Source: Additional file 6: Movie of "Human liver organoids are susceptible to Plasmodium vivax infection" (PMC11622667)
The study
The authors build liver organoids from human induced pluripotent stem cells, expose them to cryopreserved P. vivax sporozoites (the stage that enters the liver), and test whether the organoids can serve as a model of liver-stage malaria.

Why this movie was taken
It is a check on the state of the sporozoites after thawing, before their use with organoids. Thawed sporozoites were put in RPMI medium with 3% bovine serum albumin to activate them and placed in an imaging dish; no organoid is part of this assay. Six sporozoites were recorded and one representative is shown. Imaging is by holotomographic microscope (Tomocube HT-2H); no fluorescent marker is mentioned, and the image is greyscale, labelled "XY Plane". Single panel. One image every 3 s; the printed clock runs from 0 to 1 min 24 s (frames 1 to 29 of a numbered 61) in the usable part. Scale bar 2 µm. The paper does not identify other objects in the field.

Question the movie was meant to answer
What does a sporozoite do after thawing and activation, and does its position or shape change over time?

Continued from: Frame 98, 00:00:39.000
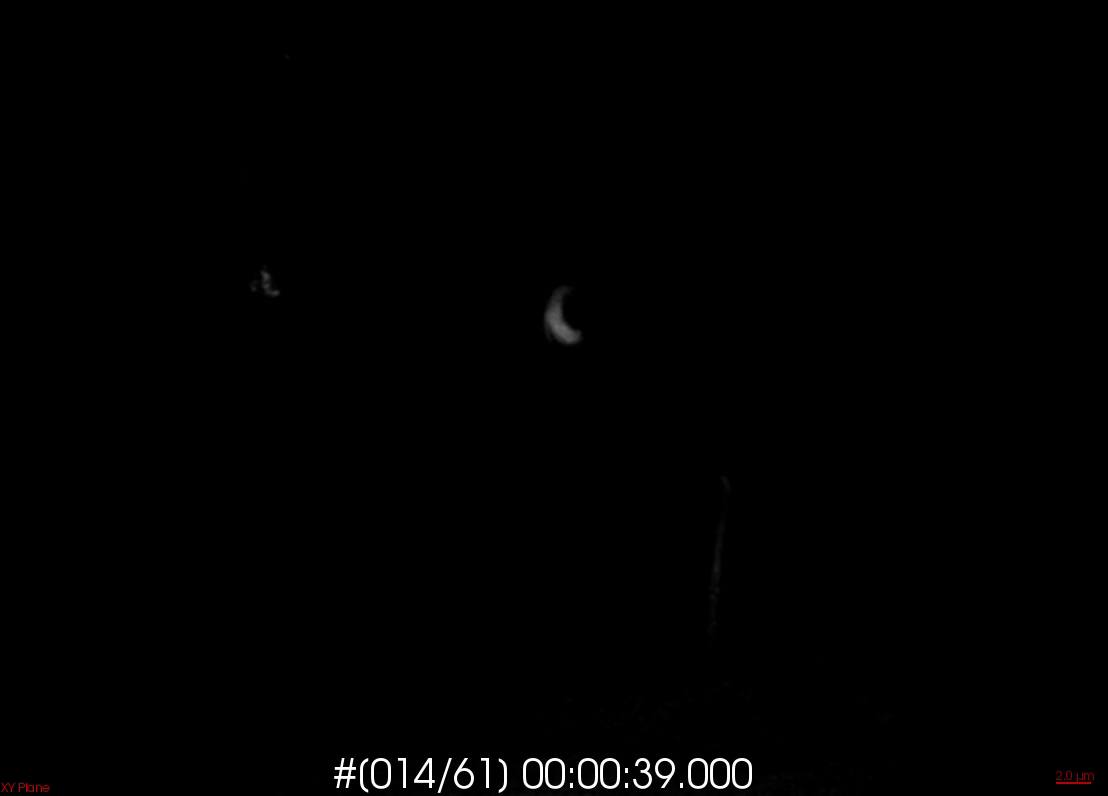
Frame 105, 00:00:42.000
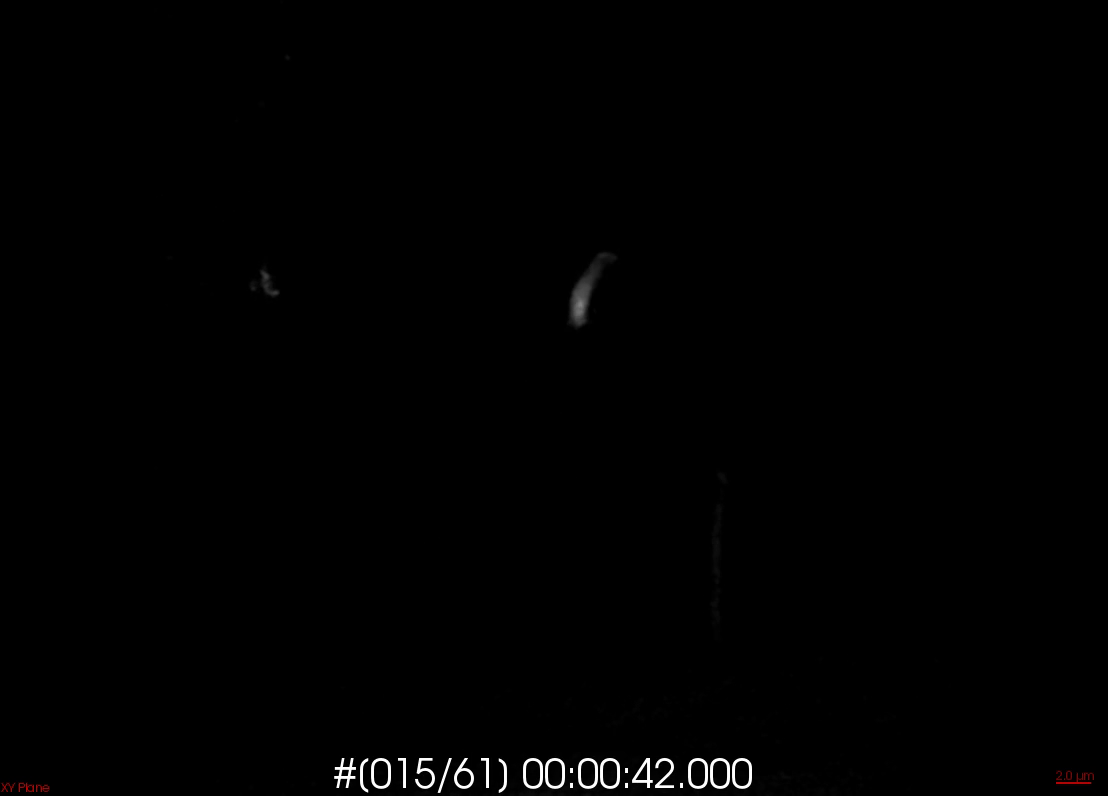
The sporozoite opens out of its tight crescent within 3 s, swinging its hooked end outward while the opposite, blunt end stays nearly in place. The hooked end travels about 3 µm, the blunt end less than 1 µm, and the end-to-end span recovers from about 3 to just over 4 µm. The middle's shift of roughly 2 µm is therefore largely unbending and levelling, not gliding.

The quick reversal supports projection over contraction for the earlier shortening. The cell is still well short of its 7 µm maximum, and its blunt end is thick and dense, so that end probably still points partly along the optical axis. Elastic recoil or active flexing of the pellicle could add to the opening, and a brief contact at the blunt end could explain its stillness.

The faint line moves less than 0.5 µm, so shared flow explains this step less well than the last. Uneven flow and free tumbling remain possible.

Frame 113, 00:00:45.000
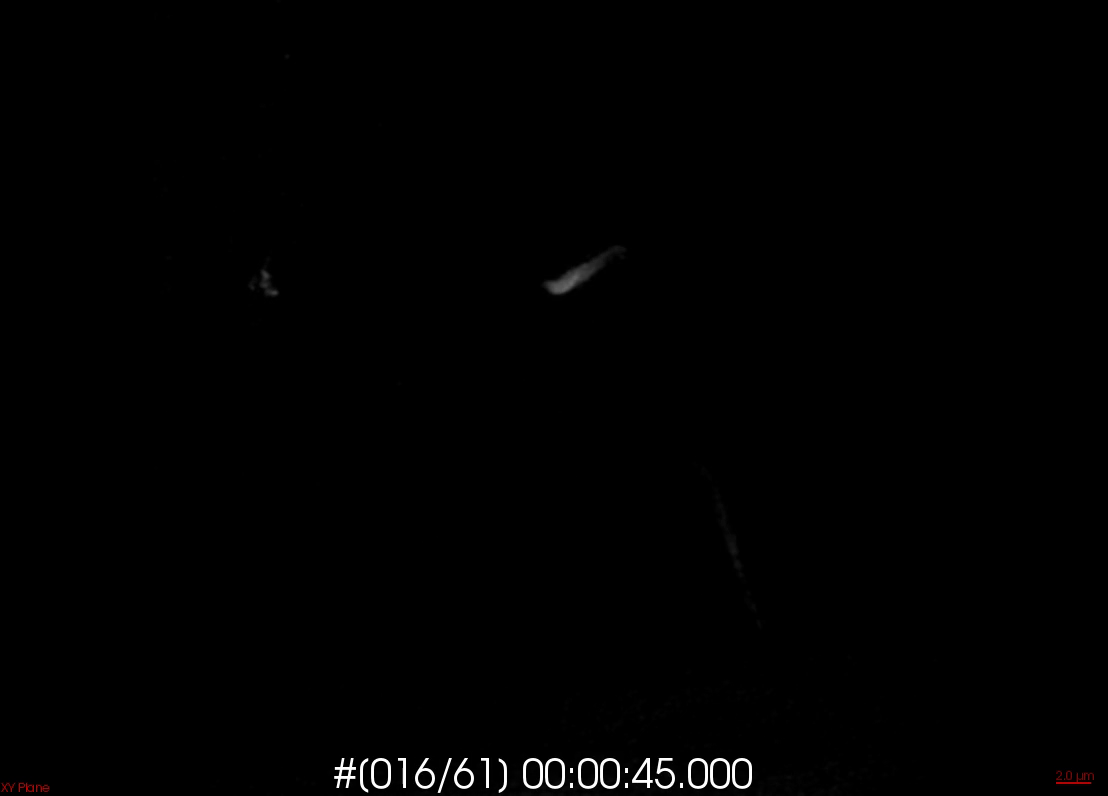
The sporozoite now pivots about its hooked end, reversing the roles of the last step. The formerly blunt end sweeps about 2.7 µm while the hooked end moves about 0.6 µm, turning the body roughly 35° without clear advance along its axis. The blunt-end contact I suggested has therefore released, or never existed. A brief adhesion near the hooked end would fit this swing, but so would tumbling in which one end happens to lag.

The visible span grows from just over 4 to about 5 µm and the thick end regains a pointed tip, supporting the view that this end was tilted and is now levelling. The two tips curve in opposite directions, making a shallow S. A flat, rigid crescent cannot project that shape, so the body probably bends or twists in three dimensions, perhaps through pellicle flexing.

The faint line turns over 20° in the opposite sense while the clump stays put, so one uniform current cannot explain both rotations. Uneven flow still could.

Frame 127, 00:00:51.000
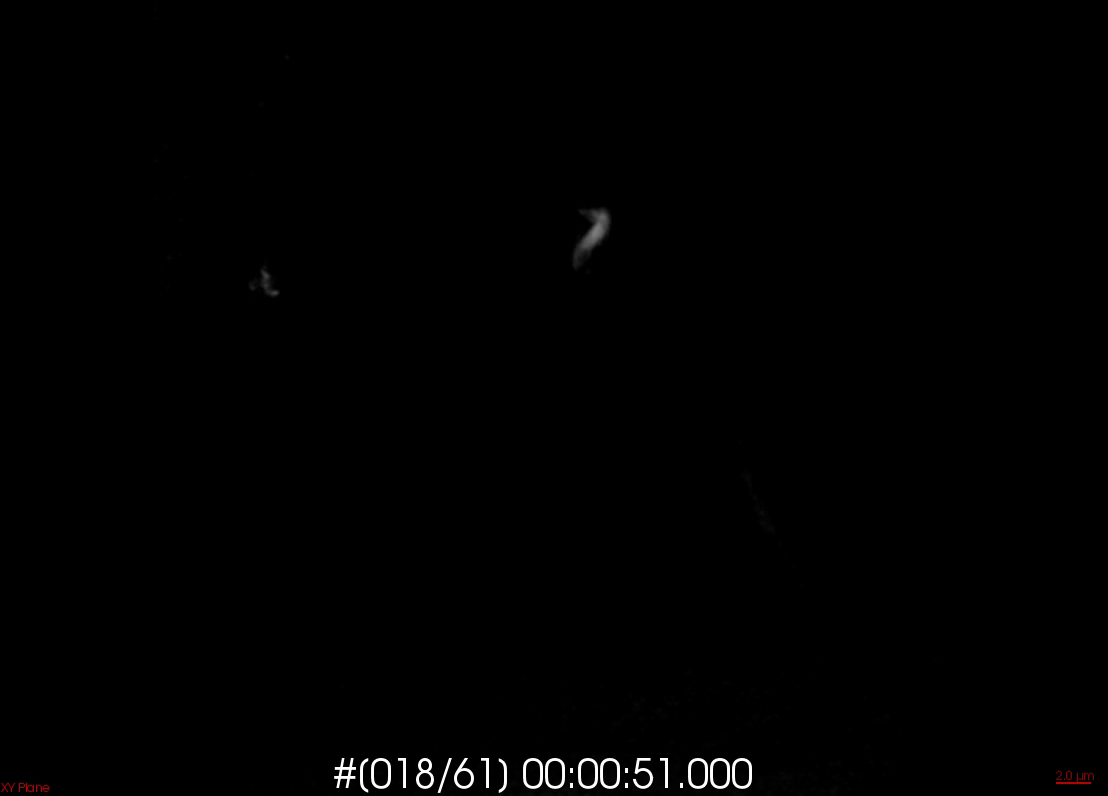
The sporozoite swings its hooked end in two stages, first turning and then folding. In the first 3 s that end sweeps about 2.5 µm and the thick end about 1.2 µm. The body turns some 25° and its shallow S becomes a single arc, so the adhesion I suggested at the hooked end is unlikely to have held. In the next 3 s the hooked tip swings back 2 µm, making a sharp hook and cutting the span from nearly 5 to just over 3 µm. Meanwhile the middle and the thick end still shift by about 1 µm, roughly 0.3 µm/s, so the cell keeps drifting as it folds.

The hook now points to the opposite side from 6 s ago, and the thick end's slight curve also seems reversed. Active flexing of the pellicle could do this, but a rigid, twisted body rolling over would also mirror its S, and tilt could exaggerate the hook.

The faint line at first shifts and turns in the same sense as the cell, then moves on while fading as part of it leaves the focal plane. Continuing travel of both fits shared flow, but drift alone does not fold a cell; that needs a roll, a tilt or active bending. This is not gliding.

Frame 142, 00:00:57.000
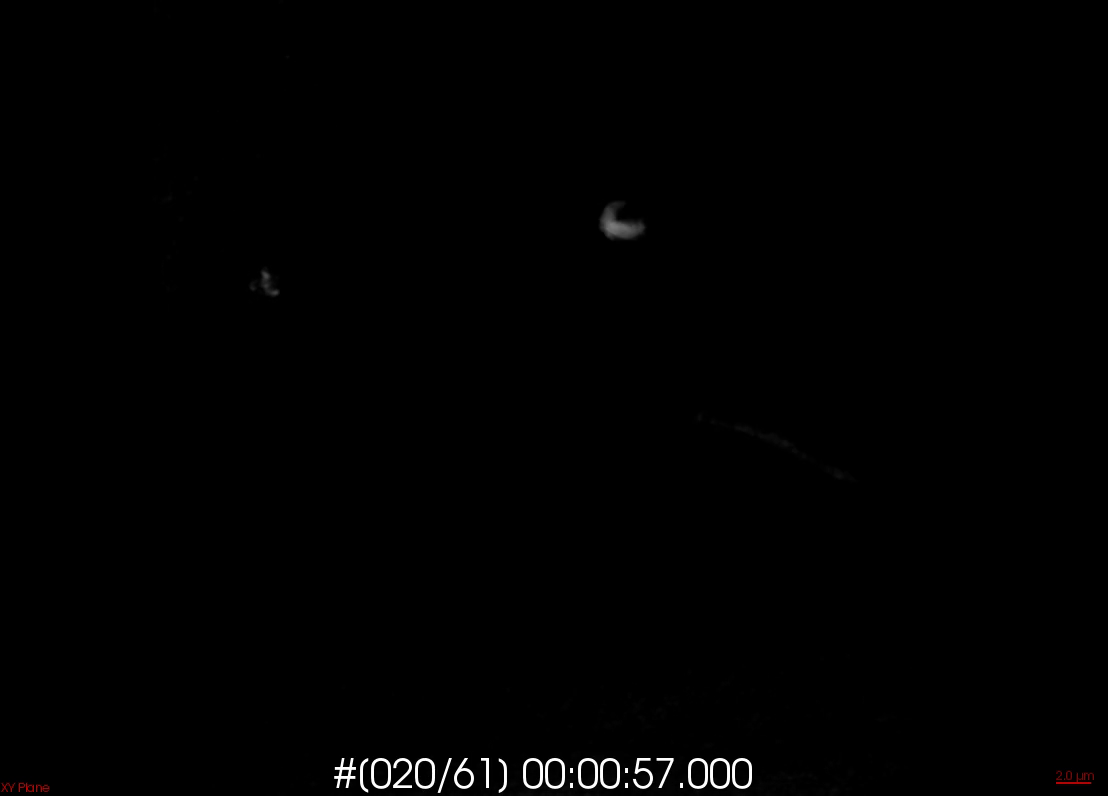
The sporozoite stays strongly folded and turns over almost on the spot. Its middle moves about 1 µm in the first 3 s and roughly 0.5 µm in the next, with no lead end, so this is not gliding. First its two arms draw together, leaving the tips about 2 µm apart. Then the compact crescent opens toward the opposite side.

A flat turn would need about 180° in 3 s, far faster than the earlier 10° per second. A roll of a curved, partly end-on body could flip the concavity more simply. Unbending and rebending the other way is possible, but would demand large, fast flexing of a microtubule-stiffened pellicle. Because I cannot follow the hooked end with confidence, I cannot choose between these.

The faint line returns to view at about 9 µm, turns some 40° and also reverses its slight bow. Bend reversal is therefore not unique to the sporozoite, which weakens it as evidence of active movement. The clump remains still.

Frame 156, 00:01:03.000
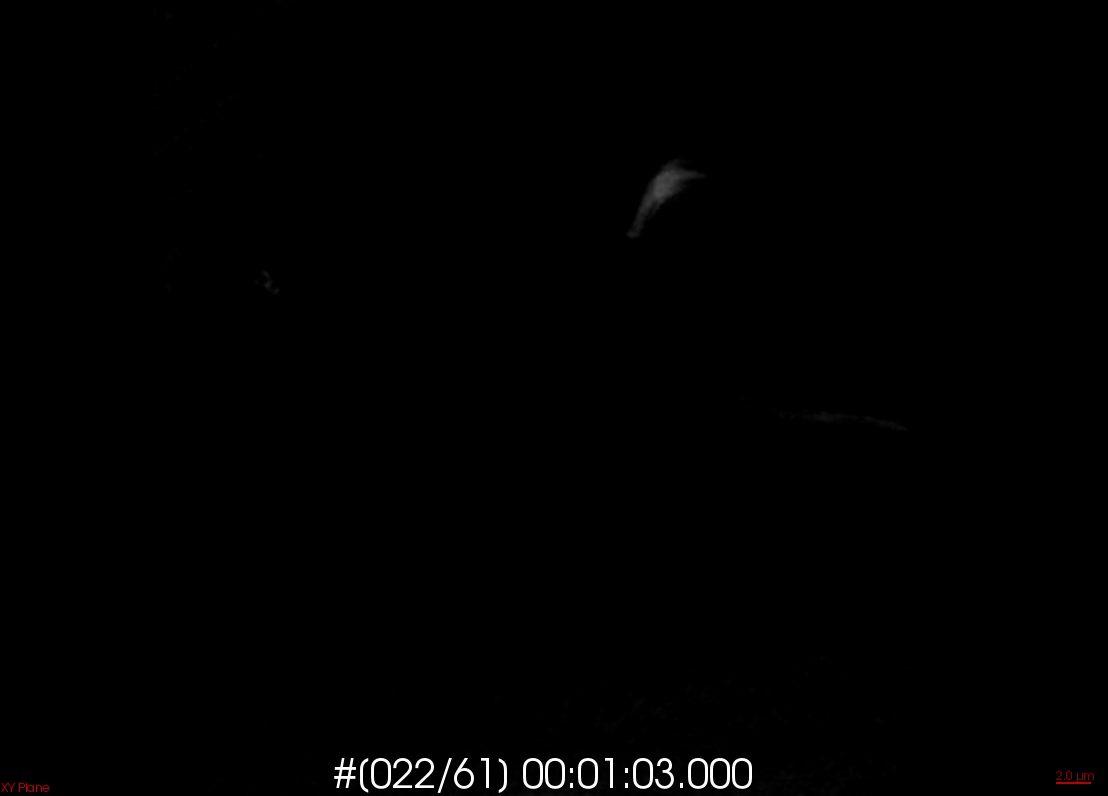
The sporozoite first opens from its compact crescent, then shifts mostly lengthwise. In the first 3 s the tip-to-tip span grows from about 2.5 to 4.5 µm while the middle moves less than 1 µm, and the concavity faces a new direction. This rapid recovery fits a curved cell tipping back into the plane, although the pellicle may also unbend.

In the next 3 s both ends move roughly 2 µm along the line between the tips, at about 0.6–0.8 µm/s with almost no turning. This resembles a short glide more than anything since the folding began, but the faint line also moves nearly 2 µm in a partly similar direction. Shared drift therefore remains likely, and without knowing the apical end I cannot say whether the lead end is the right one.

The body now looks broader and dimmer, but the stationary clump dims too, so a focus or contrast change probably contributes; this is not evidence of swelling or lost contents.

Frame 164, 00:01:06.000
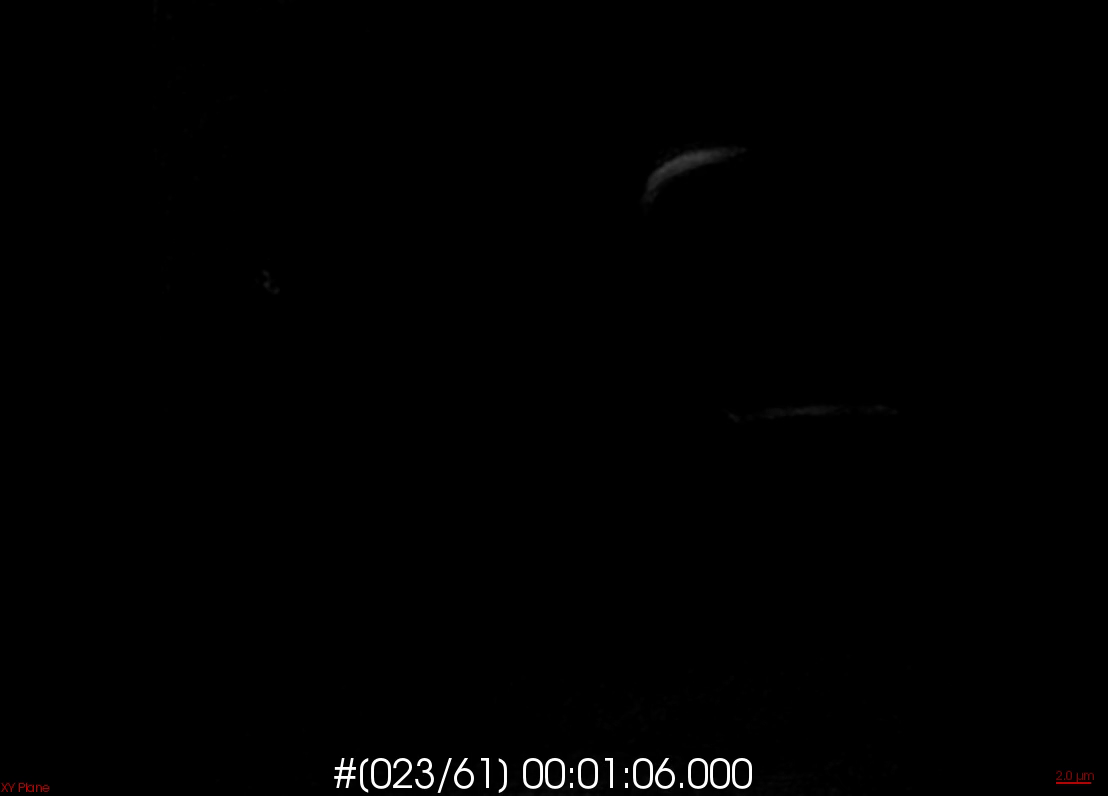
The sporozoite advances mostly lengthwise while levelling into the plane. Its middle moves about 1.7 µm, or 0.5–0.6 µm/s, toward its thin, pointed end. The lead tip travels nearly 3 µm and the rear tip under 2 µm, so the span grows from about 5 to 6.5 µm, near its earlier maximum. That growth is probably lost tilt, with some unbending of the pellicle.

The concavity stays on the same side and the body turns only about 10°, so this step resembles gliding along a gentle curve. One step cannot show whether an adhesion is pulling it, and the apical end is still unknown.

The slender, smooth arc returns, supporting the view that the earlier broadening was not swelling; tilt, focus or movement during acquisition explains it better. The faint line shifts partly the opposite way lengthwise and turns slightly in the opposite sense. Shared uniform drift therefore explains this advance poorly, but uneven flow remains possible.

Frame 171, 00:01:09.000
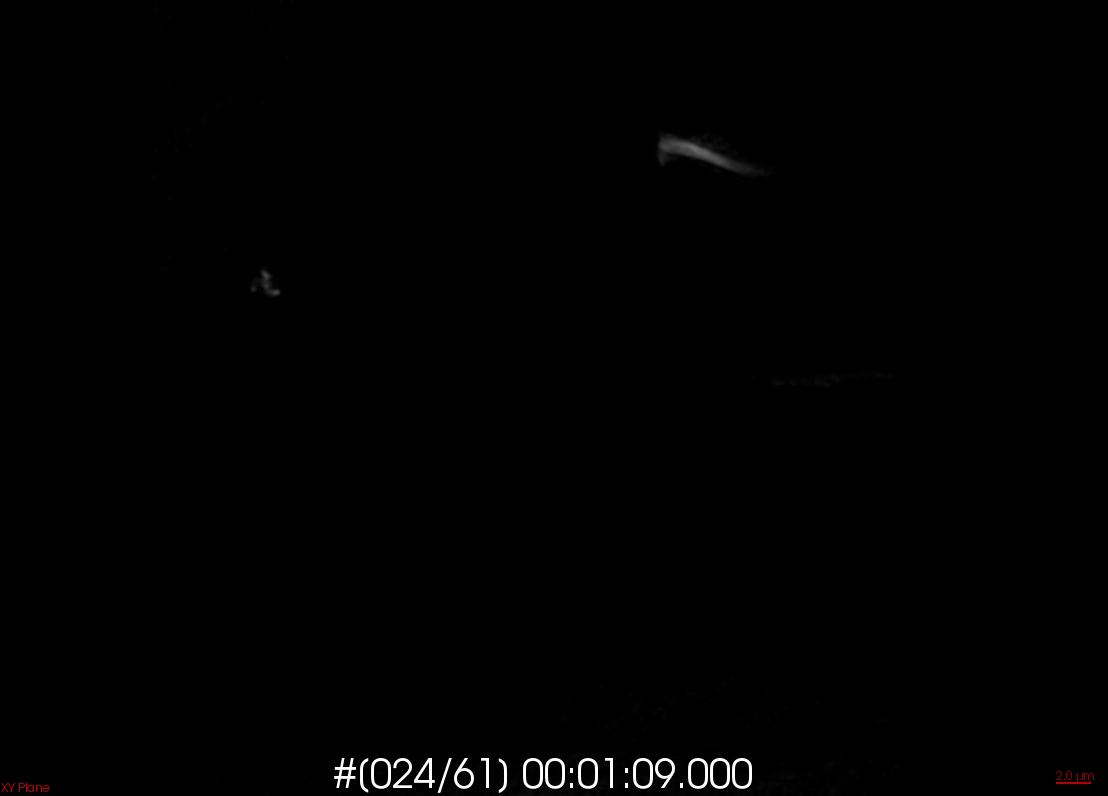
The sporozoite keeps advancing with its pointed end leading, but now turns sharply toward its former concave side. Its middle moves about 1.3 µm, or 0.4 µm/s, nearly along the body's previous outline, and the pointed tip veers about 2 µm forward and toward the concave side. This is what gliding on a curve would look like. Yet the body turns about 40°, too tight for the wider circles other *Plasmodium* sporozoites trace, and the rear end swings some 3 µm, ending outside the earlier path. Pivoting with slip therefore probably contributes.

The span stays near 6.5 µm while the arc becomes a shallow S with a blunt rear end bearing a short spur. Foreshortening alone explains this poorly. The pellicle may be flexing or a twisted body rolling; the spur could be the bent tip or attached material.

The faint line moves nearly 2 µm sideways, partly the same way, but hardly turns and fades while the clump brightens. Some drift is possible, though not one uniform current.

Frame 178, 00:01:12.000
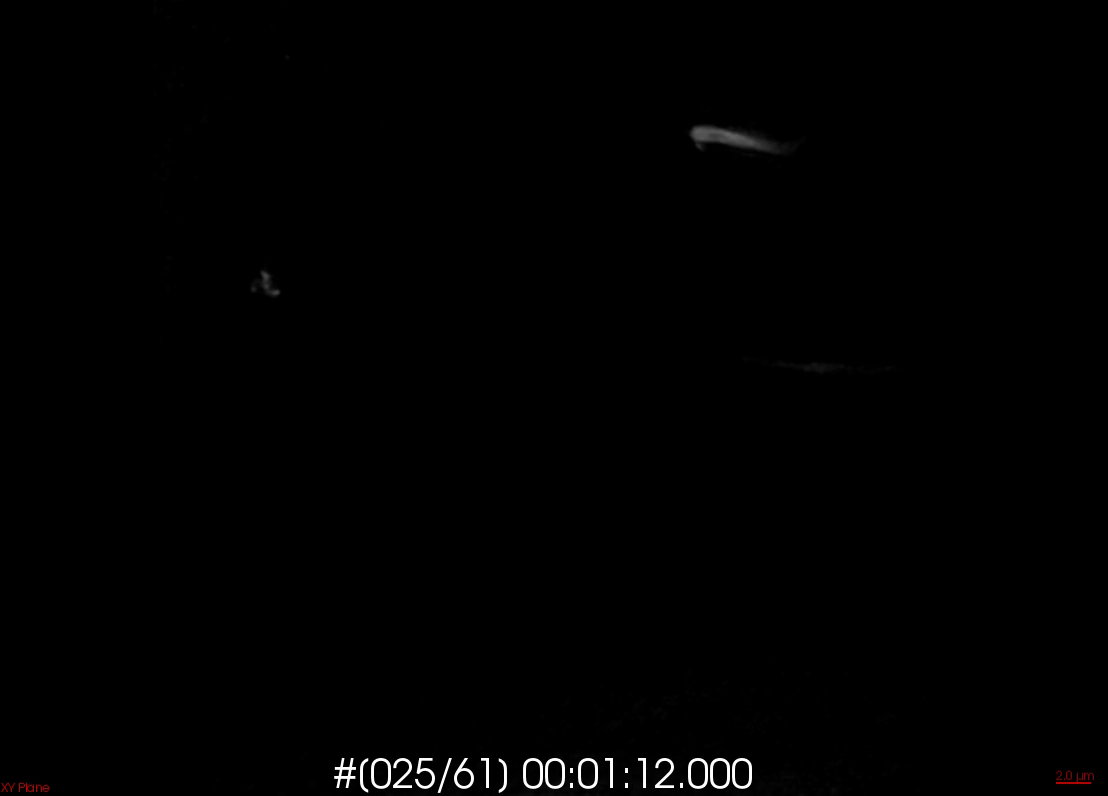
The sporozoite makes a third consecutive advance with its pointed end ahead, but slides obliquely instead of following its own axis. Its middle moves about 2 µm, or 0.6–0.7 µm/s, split almost equally between forward travel and sideways slip. Both ends move about 2 µm and the body turns less than 10°, so the sharp pivot has ended and no end is held by a fixed adhesion.

The faint line shifts about 0.8 µm in the same sideways direction, with little lengthwise movement. Drift therefore probably explains part of the slip, but accounts less well for the 0.4–0.5 µm/s forward component. Intermittent traction by surface adhesins is possible, although uneven flow could still carry the cell.

The shallow S persists at a span near 6 µm, with the pointed tip curling more and the rear spur becoming a compact hook on the same side. A large roll is therefore unlikely; slight tilt or pellicle flexing would suffice. Sustained gliding remains unproven.

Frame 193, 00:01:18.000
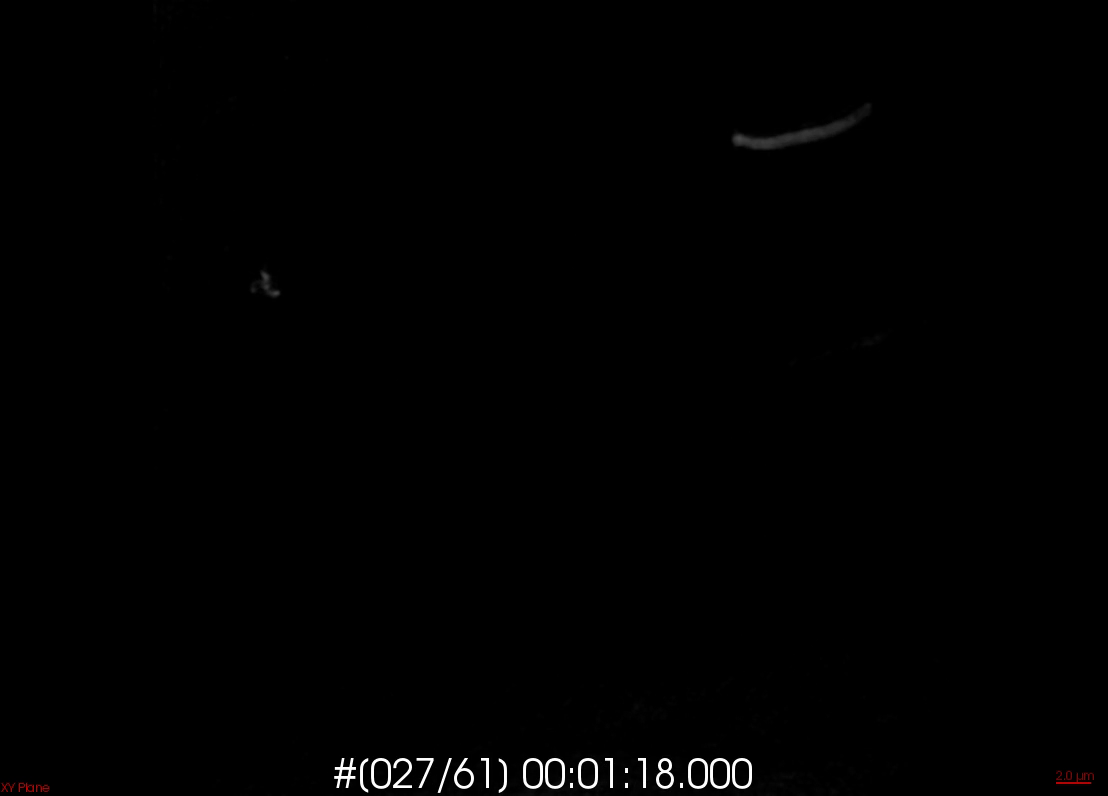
The sporozoite lies almost flat in the plane and makes its most glide-like advance yet. In the first 3 s its pointed end leads by over 3 µm while the rear moves about 1 µm. The span grows from about 6 to 8 µm, slightly beyond its earlier reach of about 7.5 µm, so much of this step is levelling. In the next 3 s the span holds and the whole cell moves lengthwise at about 0.4–0.5 µm/s, its rear following its previous outline with little slip. Adhesin traction would produce this, and the pointed end has now led for five intervals, making it the likelier apical end.

The S becomes a single arc because only the rear curve changes side. A flat crescent rolling cannot do that, so pellicle flexing or a twisted body is likely.

The faint line turns in the same sense by similar amounts. It shifts less than 1 µm at first, then about 1.5 µm, nearly as far as the cell and roughly in the same direction. The cleanest glide-like step is therefore also one that shared flow could produce by itself, and it cannot be counted as gliding.

